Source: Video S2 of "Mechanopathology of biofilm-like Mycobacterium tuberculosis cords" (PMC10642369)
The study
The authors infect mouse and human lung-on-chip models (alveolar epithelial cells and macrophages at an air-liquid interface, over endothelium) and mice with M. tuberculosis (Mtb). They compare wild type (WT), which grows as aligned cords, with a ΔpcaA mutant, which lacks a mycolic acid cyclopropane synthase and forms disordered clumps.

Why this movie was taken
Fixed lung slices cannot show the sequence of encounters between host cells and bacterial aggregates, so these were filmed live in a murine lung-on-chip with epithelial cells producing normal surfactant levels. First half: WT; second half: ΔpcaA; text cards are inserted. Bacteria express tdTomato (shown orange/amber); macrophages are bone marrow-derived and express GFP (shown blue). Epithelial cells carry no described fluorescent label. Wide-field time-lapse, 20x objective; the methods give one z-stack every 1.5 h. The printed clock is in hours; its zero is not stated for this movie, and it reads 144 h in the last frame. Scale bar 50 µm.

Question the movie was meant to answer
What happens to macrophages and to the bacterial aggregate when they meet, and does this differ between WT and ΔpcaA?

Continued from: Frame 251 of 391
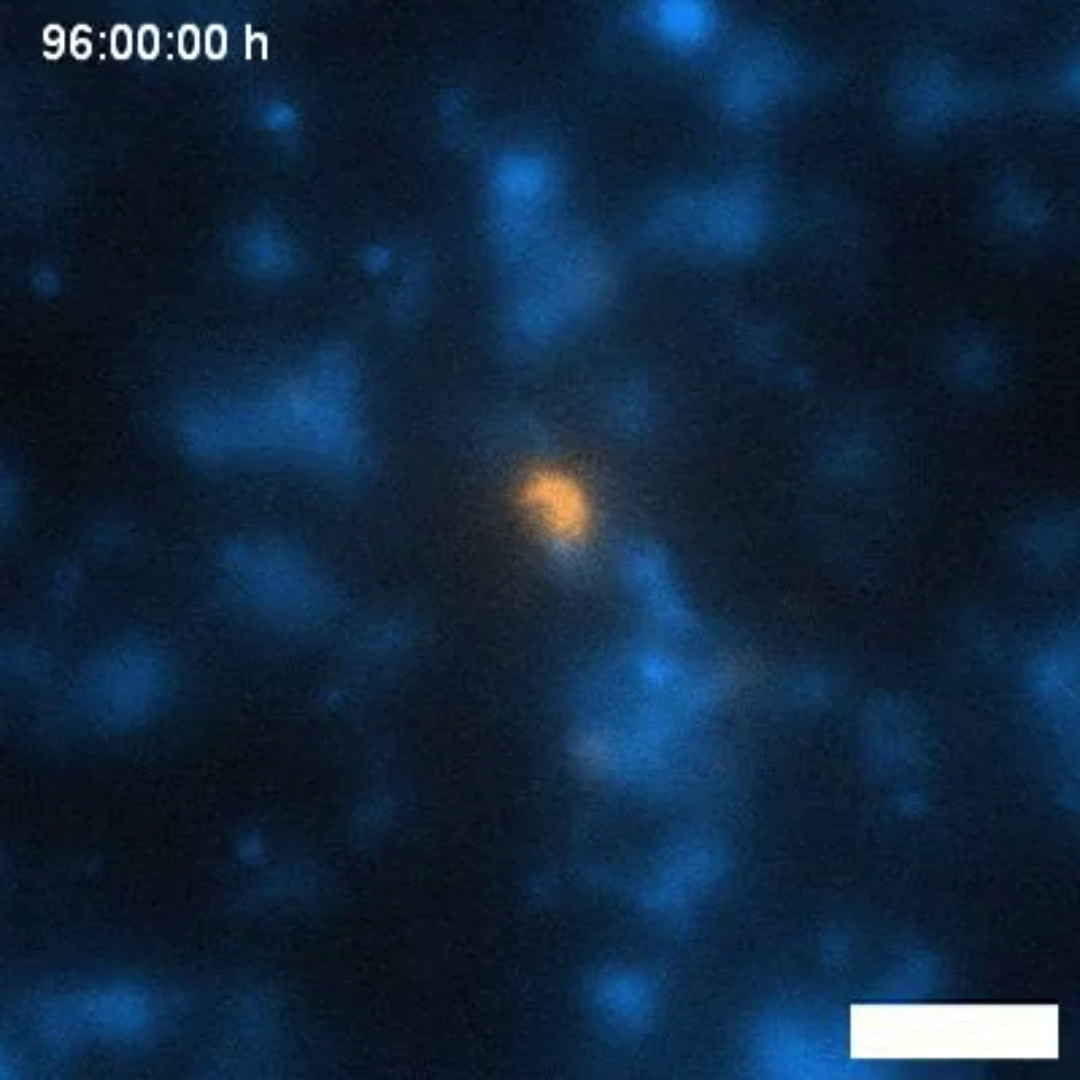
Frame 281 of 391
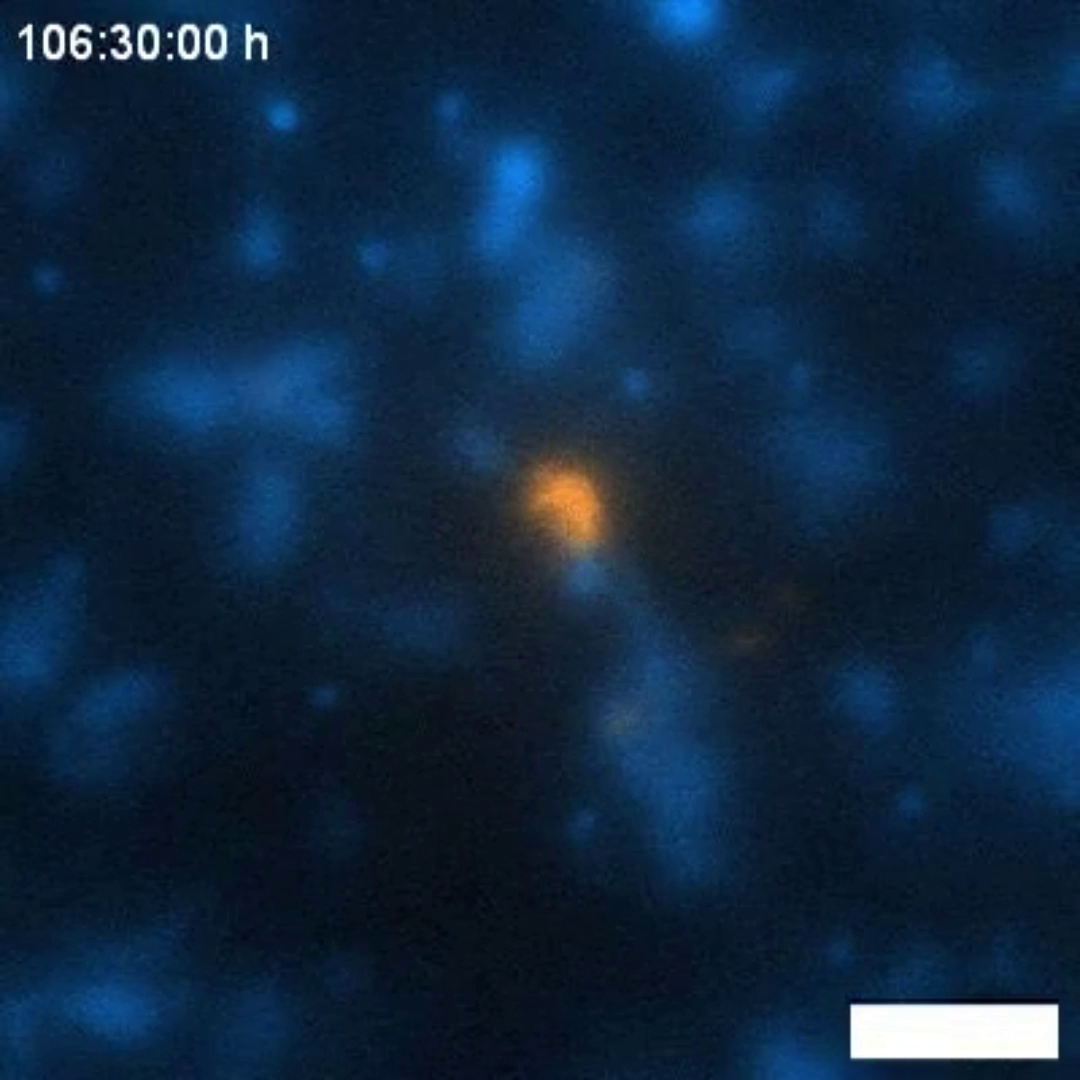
The nearest macrophage probably reached the ΔpcaA clump, then lost most of its visible GFP. Its extension closes the gap by 97.5 h, and by 99 h a GFP-positive part lies against the bacteria, separated from the dimming body. The body fades stepwise, and the bright spot within it, probably cytoplasm at a pore, is gone by 103.5 h, while the part beside the clump shrinks to a compact piece that lasts through 106.5 h. A dying cell whose front broke away would fit, but this piece could also be a second cell, since faint GFP already lay there at 96 h.

By 105 h a long GFP-positive cell is filling the vacated site and stretching toward the clump. It is probably the neighbouring macrophage that lay farther away, because GFP at its old position has largely gone. It now overlaps the faint tdTomato patch that outlasted the first cell's fading, so it may be meeting bacteria left behind. The clump stays cohesive as its area rises by about a quarter in 10.5 h, to roughly 22 by 15 µm, which fits steady growth.

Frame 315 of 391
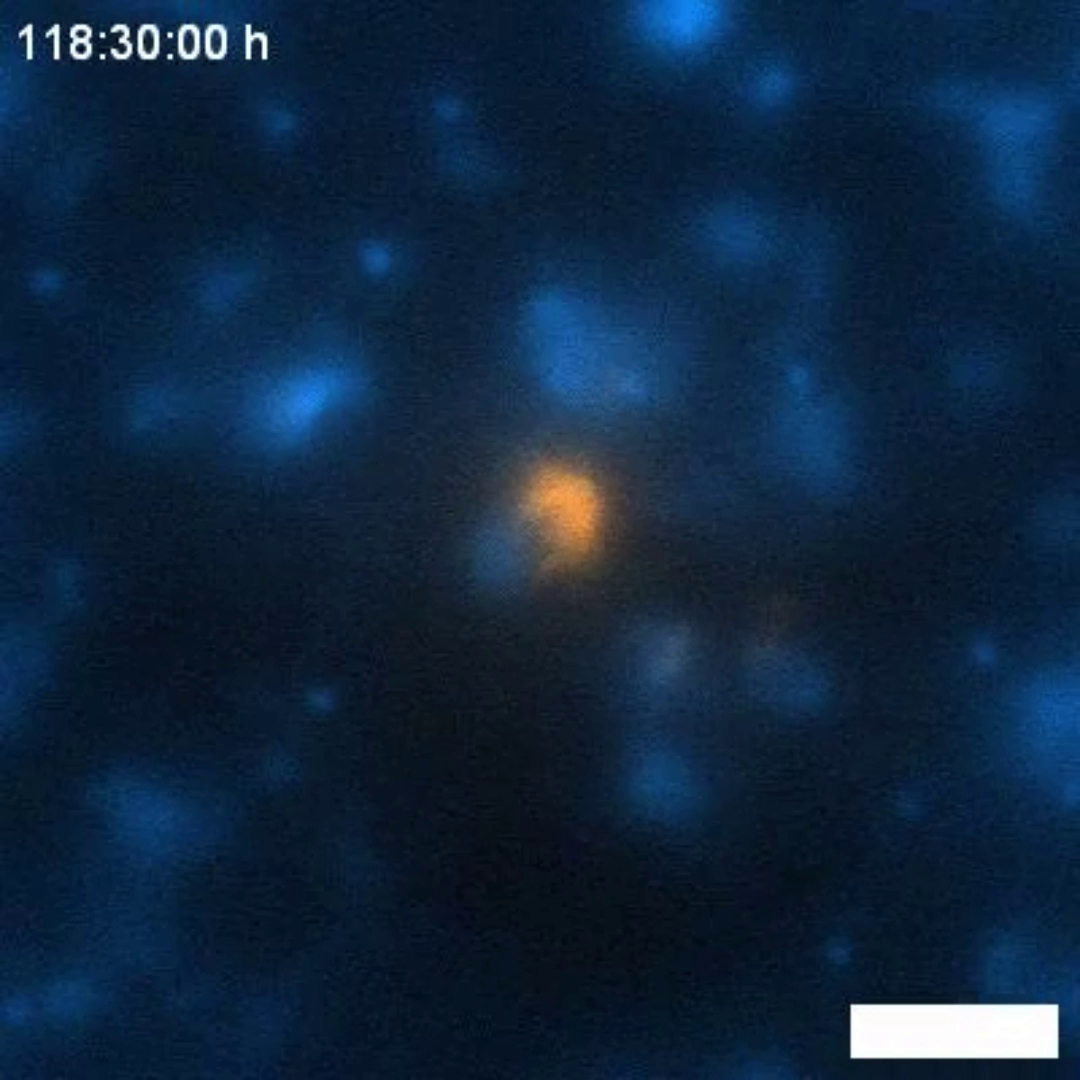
The ΔpcaA clump is drawing repeated macrophage visits, but contact has not yet brought a clear death. The compact GFP piece at its flank is gone by 108 h; it may have leaked out, or been withdrawn into or engulfed by the stretched macrophage next to it. That cell sends a thin process along the bacteria at 109.5 h and pulls it back by 111 h, then shortens, dims and ends as separate compact patches. This could be dying fragmentation, or lobes joined by cytoplasm too thin to see. A faint tdTomato patch shifts roughly 20 µm along with it, so this cell probably carries bacteria, and any death need not come from the clump alone.

From the opposite side, another macrophage holds a dim extension near the clump for hours; between 115.5 and 118.5 h its bright rear disappears and a broad body appears roughly 35 µm nearer, fitting migration along the extension. Small GFP-positive parts also appear at one flank from 112.5 h and at the other from 117 h, so some host contact continues. The clump stays cohesive and grows by another fifth, to about 23 by 18 µm.

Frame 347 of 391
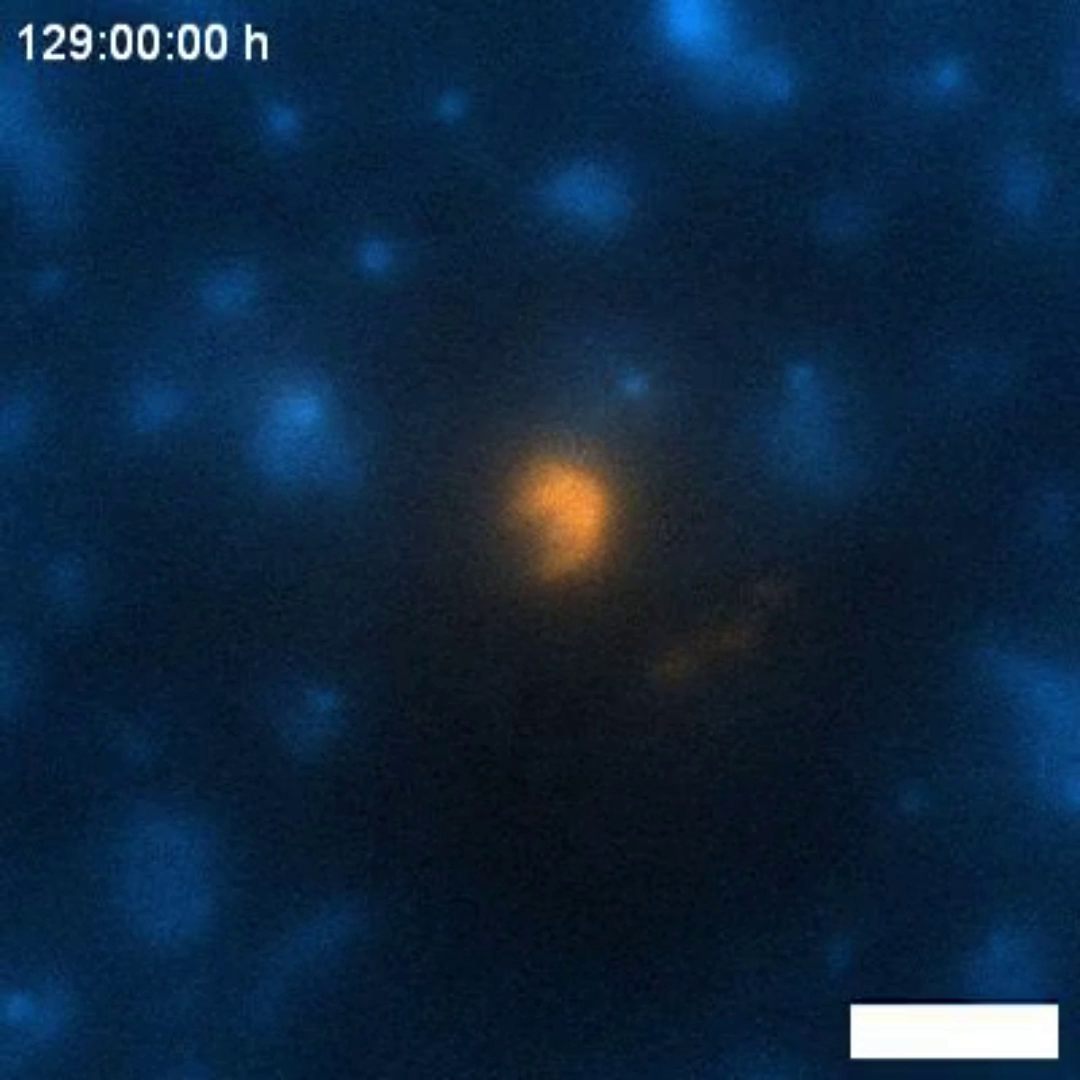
The ΔpcaA clump now gives its clearest contact-then-loss sequence. The broad macrophage beside it narrows by 123 h and reaches the bacteria by 124.5 h as its GFP dims. At 126 and 127.5 h it is a brighter, narrow body pressed against them; by 129 h only a spot at the likely pore and a faint haze remain. Loss within about 4.5 h of first clear contact, and 1.5 h of the last, fits membrane rupture, although defocus or movement through the pore remains possible. A smaller GFP-positive body at the clump's flank also disappears after 123 h, while macrophages farther away persist and reshape, arguing against general dimming.

The fragmented macrophage now looks more like a death than thinly connected lobes: most of its patches vanish by 121.5 h and the last trace by 124.5 h, leaving a faint tdTomato strand, probably its released bacteria. The clump keeps growing through these encounters: it stays cohesive, and its area, now about 26 by 20 µm, is twice that at 96 h. Ordered cording therefore does not seem necessary for killing or for growth afterwards.

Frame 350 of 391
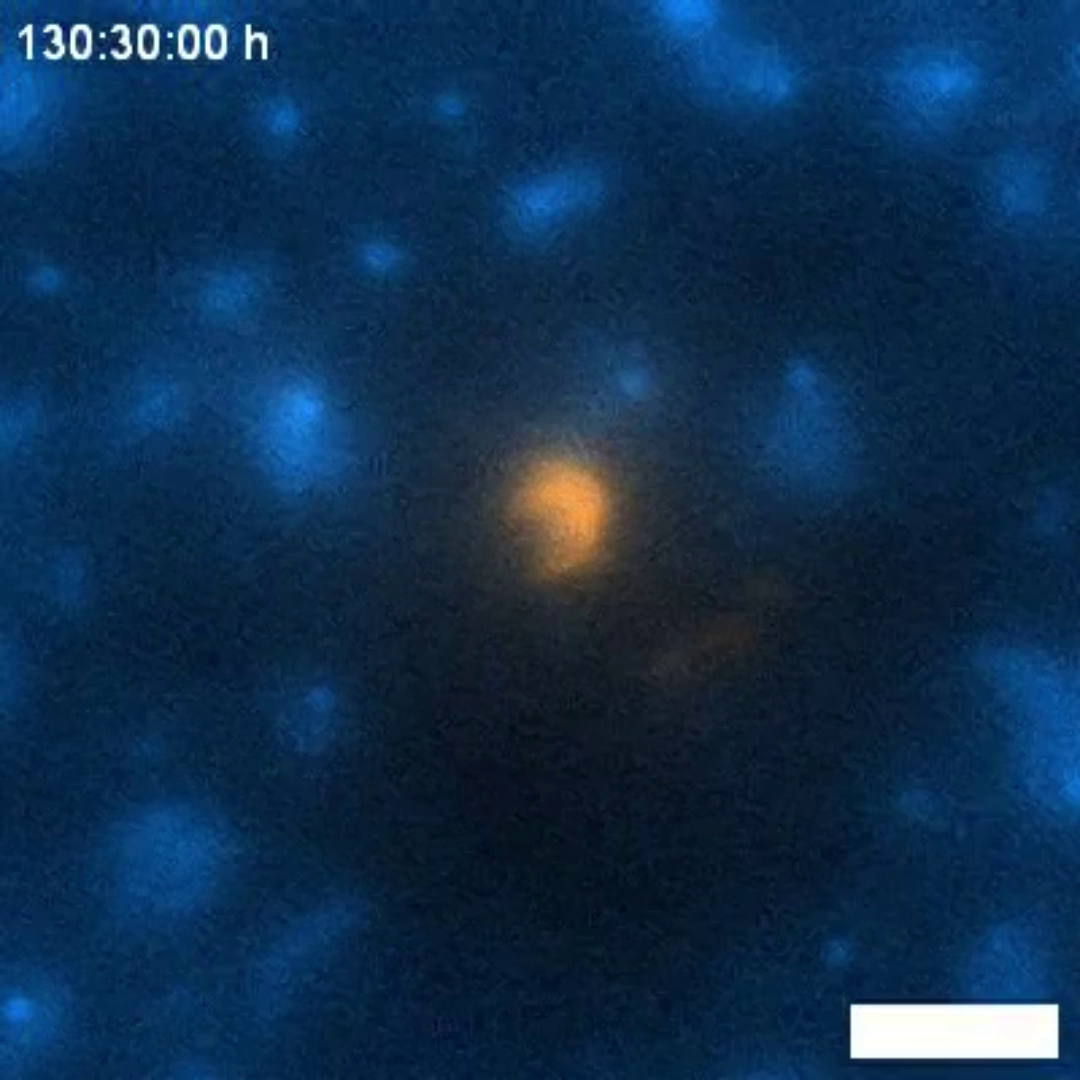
The macrophage that faded against the ΔpcaA clump does not regain its bright body by 130.5 h, which makes a momentary focus lapse a little less likely. However, a GFP spot at the likely pore, about 20 µm beyond the bacteria, persists with a faint haze. The whole field reads about a fifth brighter at this time point, so the haze has hardly changed relative to its surroundings. Freely soluble GFP should drain from a ruptured cell, so this remnant may be cytoplasm trapped in the pore, or a living cell lying mostly out of focus. Lysis therefore remains probable rather than settled.

Macrophages not touching the clump are still active: one farther out narrows and shifts roughly 8 µm, while another spreads from a spot into a broad body, perhaps emerging from a pore. Those about 60 µm away on either side keep their GFP. The bacteria hold the same curved mass, only a few per cent larger, as expected over 1.5 h, and the nearby tdTomato strand remains without a visible host cell.

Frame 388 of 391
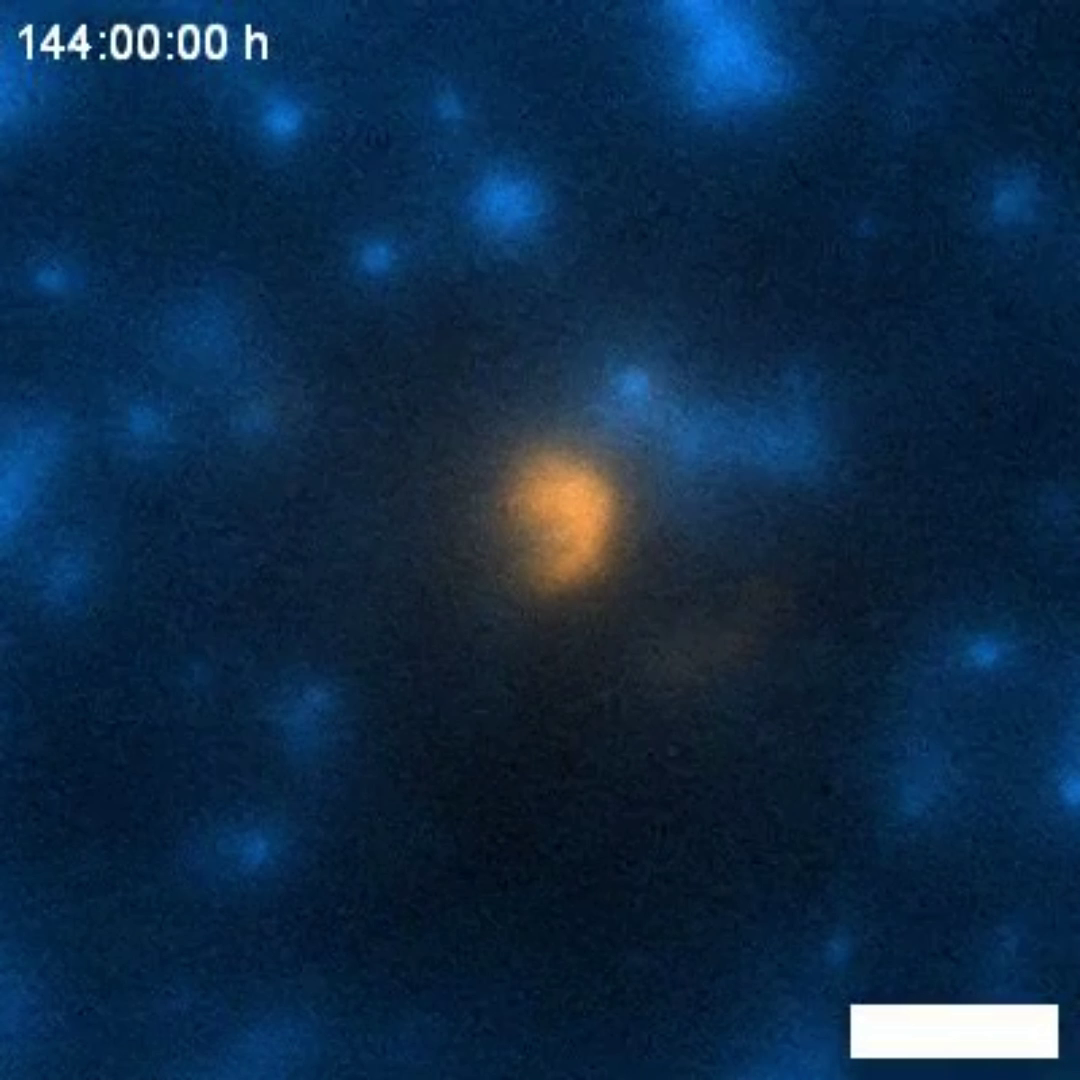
The ΔpcaA clump meets another macrophage, which is still alive when the record nears its end. The likely pore beside the clump brightens by 138 h, probably refilled with cytoplasm as the cell that sat about 60 µm away reaches over it. This cell visibly stretches toward the bacteria from 139.5 h; GFP lies along their flank by 141 h and a broad band links pore and cell body at 142.5 and 144 h. It has therefore kept its GFP through about 3 h of apparent contact.

The macrophage on the opposite side argues against death only by touching this clump. It stays bright through 135 h, then loses its GFP by 136.5 h without visibly reaching the bacteria. A faint tdTomato patch was already detectable inside it while it was bright and remains in its place afterwards, so it probably carried bacteria of its own and was not an uninfected bystander. Several more distant macrophages also shrink or fade, by death or movement.

The clump stays cohesive and expands by about another third, to roughly 31 by 23 µm, partly filling its concavity, which fits continued growth. Without PcaA, the bacteria evidently still multiply through repeated host encounters.

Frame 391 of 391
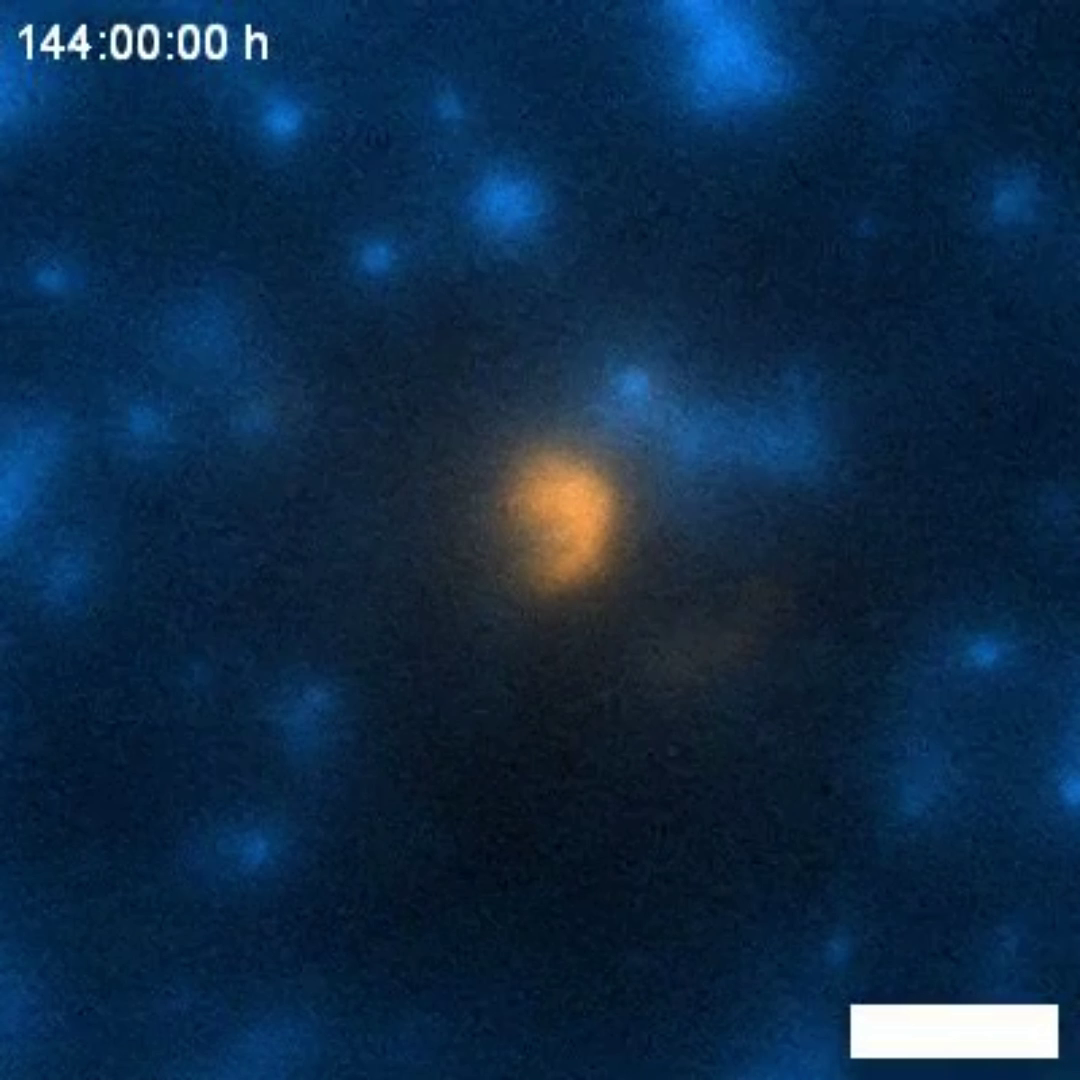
The ΔpcaA clump and its newest macrophage show no change, because the clock stays at 144 h and the record ends on a held time point. That macrophage still has GFP along the clump's flank, so its fate is unknown.

Across both halves, macrophages near or touching bacteria lost GFP while the aggregates stayed cohesive and grew: probably one at the WT aggregate after more than 30 h of association, and at least one at the ΔpcaA clump within hours of first clear contact. The bacterial area rose about 3.5-fold in 43.5 h for WT and 2.8-fold in 48 h for ΔpcaA, so macrophages stopped growth of neither. The mutant probably keeps enough membrane-damaging activity, perhaps through ESX-1, to kill without ordered cords. Rates cannot be compared, since the aggregates differed in size and some fading macrophages probably already carried bacteria. Ordered packing may instead matter for how cords press on host cells or resist clearance, which this movie does not test.

Enlargement shows that many bacteria are alive and dividing, but not that every bacillus is.

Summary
Macrophages crawl over surfactant-producing epithelium and meet Mtb masses that keep growing and are probably too large to clear. Known virulence systems such as ESX-1 could then damage their membranes.

In the WT half, an aggregate about 13 by 7 µm at 96 h, already within a dim GFP-positive host, bent into a crescent between 105 and 114 h. The host kept its GFP, extended processes and rounded up through 130.5 h, then lost GFP by 132 h with the bacterial outline unchanged. The bacteria bulged outward by 133.5 h and stayed one mass to 139.5 h. One neighbour reached their edge at 133.5 h and survived; GFP on the other side was almost gone by 135 h.

In the ΔpcaA half, a clump about 20 µm long at 96 h received repeated visits. One macrophage reached it at 97.5 h and largely faded by 103.5 h. Another touched it by 124.5 h, was pressed against it at 127.5 h and lost most of its GFP by 129 h. A further one touched it by 141 h and was still GFP-positive at 144 h.

Both aggregates stayed cohesive while their area grew, about 3.5-fold in 43.5 h (WT) and 2.8-fold in 48 h (ΔpcaA), so macrophage contact neither dispersed nor stopped them.

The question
The movie answers partly. Macrophages lost GFP after contact or close association with both strains, and both aggregates went on growing. The clearest WT event is abrupt loss after more than 30 h of association (frames 126–178). The clearest ΔpcaA sequence is loss within about 4.5 h of first clear contact (frames 315–350), although a GFP remnant leaves lysis unproven. Ordered cording therefore does not seem necessary for killing. Contact is not quickly lethal in every case: a neighbour survived at least 6 h after touching the WT aggregate, and in the companion movie of WT cords a cord-bearing macrophage kept its GFP from 105 to 145.5 h. Strict contact dependence is not shown either, because other macrophages faded without visibly touching the main aggregates (frames 62–113 and 350–388). Killing rates cannot be compared between one WT and one larger ΔpcaA aggregate, without a death marker.

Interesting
1. A macrophage near the ΔpcaA clump lost GFP by 136.5 h without visibly touching it. A faint tdTomato patch was detectable inside it beforehand and remained afterwards, so its own bacterial load may have killed it (moderate confidence). Confocal imaging with a membrane-integrity dye could relate intracellular load to death.

2. Macrophages repeatedly approached the ΔpcaA clump, one covered a tdTomato patch left where another had faded, and a WT neighbour spread to the exposed bacteria within 3 h of the host's GFP loss. Bacteria or dying cells may attract new hosts and pass infection on, as in the serial killing seen in cultured human macrophages [PMC5319838] (low to moderate confidence; chance encounters are possible). Tracking could test directional bias, with chemokine-receptor blockade and photoconvertible bacteria testing recruitment and transfer.

3. The WT bacteria curved around a GFP-filled pocket, became rounded within the host, held that outline as GFP vanished and bulged outward only at the next time point. The living cell, perhaps its nucleus, may have confined the growing aggregate until rupture released it (moderate confidence, from one cell). Three-dimensional imaging with nuclear and membrane labels, combined with laser rupture of the host cell, could test this.

